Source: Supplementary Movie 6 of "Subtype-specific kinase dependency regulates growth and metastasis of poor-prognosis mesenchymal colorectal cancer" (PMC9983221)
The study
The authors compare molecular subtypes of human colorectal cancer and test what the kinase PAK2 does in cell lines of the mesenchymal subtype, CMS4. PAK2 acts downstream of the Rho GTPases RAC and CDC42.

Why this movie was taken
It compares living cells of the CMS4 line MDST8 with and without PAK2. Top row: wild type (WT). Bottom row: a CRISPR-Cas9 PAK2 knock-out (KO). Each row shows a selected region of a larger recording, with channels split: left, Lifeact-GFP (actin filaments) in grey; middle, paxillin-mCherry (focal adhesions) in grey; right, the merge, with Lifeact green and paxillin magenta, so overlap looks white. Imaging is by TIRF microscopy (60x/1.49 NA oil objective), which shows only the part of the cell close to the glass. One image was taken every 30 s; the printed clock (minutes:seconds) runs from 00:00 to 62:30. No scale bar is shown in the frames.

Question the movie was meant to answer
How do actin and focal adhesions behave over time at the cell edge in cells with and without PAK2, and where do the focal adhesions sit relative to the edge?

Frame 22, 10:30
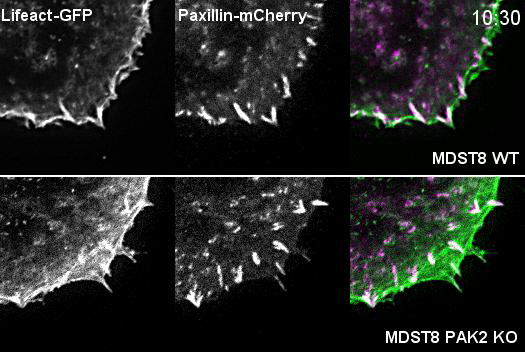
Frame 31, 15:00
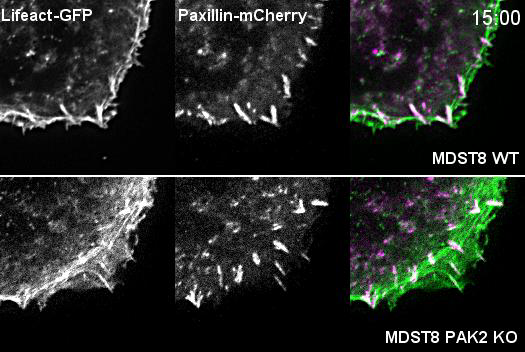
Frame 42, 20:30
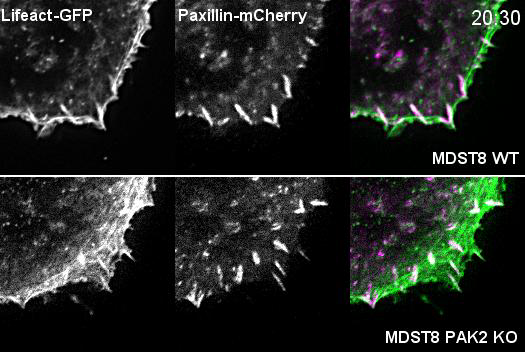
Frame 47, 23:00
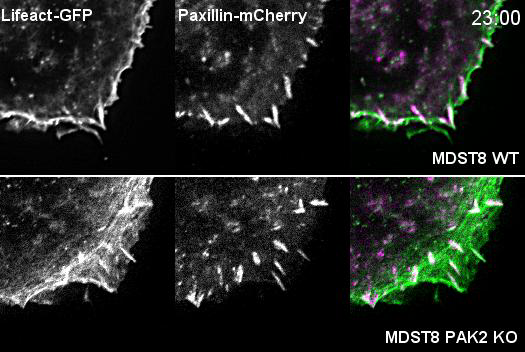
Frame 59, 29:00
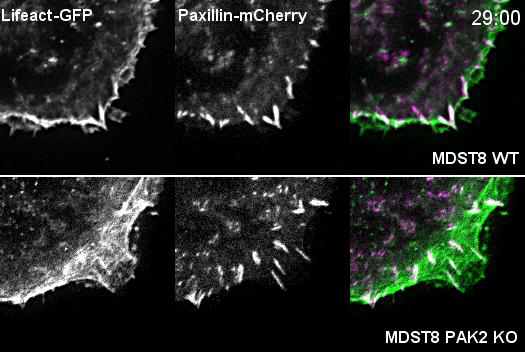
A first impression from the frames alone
In the KO cell, lasting new edge adhesions appear at spikes or pointed corners, then lengthen inward from a fixed outer tip while sheets come and go around them. Seen: the paxillin streaks at the lower corner (by about 04:00) and middle spike (from about 07:30), and the dot then streak at the farther spike (about 44:00 to 50:30), all start at pointed sites. None clearly starts in the middle of a sheet, although sheets repeatedly fill the bays (15:00, 23:00, 33:30, 56:00). The outer ends barely move while the streaks brighten and extend inward. Established: filopodium shaft adhesions can mature when a lamellipodium cycles over them. Inference: the spike acts as a template, and repeated sheet advance and recoil loads the contact and builds it. The anchors would then be a product of failed protrusion, not only a cause of successful protrusion. The background asks only where adhesions sit, not how they are built.

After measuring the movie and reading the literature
Edge anchors start at points and lengthen inward
In one colorectal cancer cell lacking PAK2, three of three followed edge attachments that began at spikes or sheet corners grew 17 or more pixels inward from a nearly fixed outer end, but a normal cell does the same at least once and the behaviour is already described in fibroblasts.

What went against the finding comes first. The proposed mechanism, that repeated sheet advance and recoil loads a spike and builds the anchor, has no force or myosin measurement, and its timing test failed: paxillin grew less while sheets receded in 2 of 3 streaks (advancing/receding 77.8/40.0 and 84.1/24.0) and equally in the third (85.4/77.7); of three correlations with sheet cover only A's stands out. The claim that lasting adhesions start only at pointed sites was not shown, because the birth census of the full cell was too noisy and one lobe makes streaks side by side in a broad front. The behaviour is not absent in the control.

What is seen is narrower and solid. In one KO cell, 3 of 3 named streaks keep a nearly fixed outer end while the inner end moves into the cell. Outer ends differ by at most about 2 px between start and finish; inner ends move 17-18 px by one measurement and 17-27 px by a second tracker that covers more of the early growth. Drift is under half a pixel and the channel fades. B's outer part briefly withdrew about 6 px and recovered.

The origins differ. A is already a dot at the corner of a filled sheet at frame 1. B begins as a distal actin patch, seen apart from the body in TIRF, and becomes a spike later. Only C, 1 of 3, starts on a clear filament. "Outlying contact" is safer than "spike template".

The same tracker counted tip-anchored inward growth in 5 of 16 KO streaks, 2 of 18 MDST8 WT streaks, 1 of 10 HuTu-80 KO streaks and 0 of 7 HuTu-80 WT streaks, with rough tracks outside the MDST8 KO. A WT streak visibly begins at a small edge spike and lengthens. The HuTu-80 KO candidate was not convincing by eye. One field per condition cannot show a PAK2 effect.

The source paper describes where adhesions sit and which protrusions form, not how anchors are built, although Fig. 4E runs close to these streaks and Fig. S3C shows them growing. Hu et al. 2014 already describe rearward growth of filopodial adhesions that lamellipodia overrun and mature, and growth along an actin bundle is known.

Conclusion (inference): a clear example of a known maturation route in a new cell type, of low interest, with no tested link to PAK2.

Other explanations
1. Repeated recoil of sheets loads and builds the contact (first reader's mechanism): came out against in 2 of 3 (growth lower while receding), no effect in 1 of 3; in B mass change correlated -0.49 with collapse. Delayed effects not excluded: B length vs collapse gave +0.50 but at lag -4, growth before collapse. About 0.1.
2. The contact comes first and the spike is what is left when a sheet withdraws: fits A (sheet corner, frames 1-4, spike left in 5-8) and probably B; not C. About 0.5 for A and B; compatible with the main explanation.
3. PAK2-specific inward growth: weakened by the WT case and by HuTu-80 KO streaks that slide. About 0.05.
4. TIRF illumination or cytosolic paxillin: may inflate the sheet correlation; cannot explain a sharp inner end moving 17-27 px after flank subtraction. About 0.1 as full explanation.
5. Drift, bleaching, saturation: excluded as the cause.
6. Lasting adhesions start in sheets as often as at spikes: not excluded. Median site in the noisy census was at the 37th percentile of random edge sites for pointedness (B 7th, C 8th); 9 of 22 at or below the 25th, 5 of 22 above the 50th, many not real edge births.

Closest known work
Nearest: PMC4167701 (opened at passages), Hu et al. 2014. Same: integrin contact near a filopodium tip, rearward elongation, lamellipodium advancing over it, maturation where the lamellipodium cycles, growth suppressed by MLCK inhibition. Differs: fibroblasts, beta3-integrin, growth over minutes. Left as new: only the example, paxillin in a PAK2 KO cancer cell with lengthening over as much as an hour.
PMC3726642 (opened at passages): adhesions elongate along an actin bundle template, about half the flow rate, largely insensitive to tension.
PMC5651867 (opened at passages): myosin-X gathers at nascent adhesions before the filopodium, i.e. contact before spike.
PMC6689027, PMC2535565: only openings read, on force-dependent filopodial adhesion and on flow and adhesions.

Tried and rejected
My earlier statement that WT adhesions do not lengthen inward was wrong: a matched tracker and a visual check found it in WT. B's first kymograph line was misaligned, redrawn in a check. Bay-area correlations on unsubtracted paxillin with many lags gave mixed signs and were replaced by zero-lag flank-subtracted tests. The full-cell birth census mixed interior puncta with edge births. Numerical ends in a check ran off the window; the tracker of a check replaced them, but still jumps between merged streaks. Searches for PAK2 with adhesion lengthening gave no direct match.

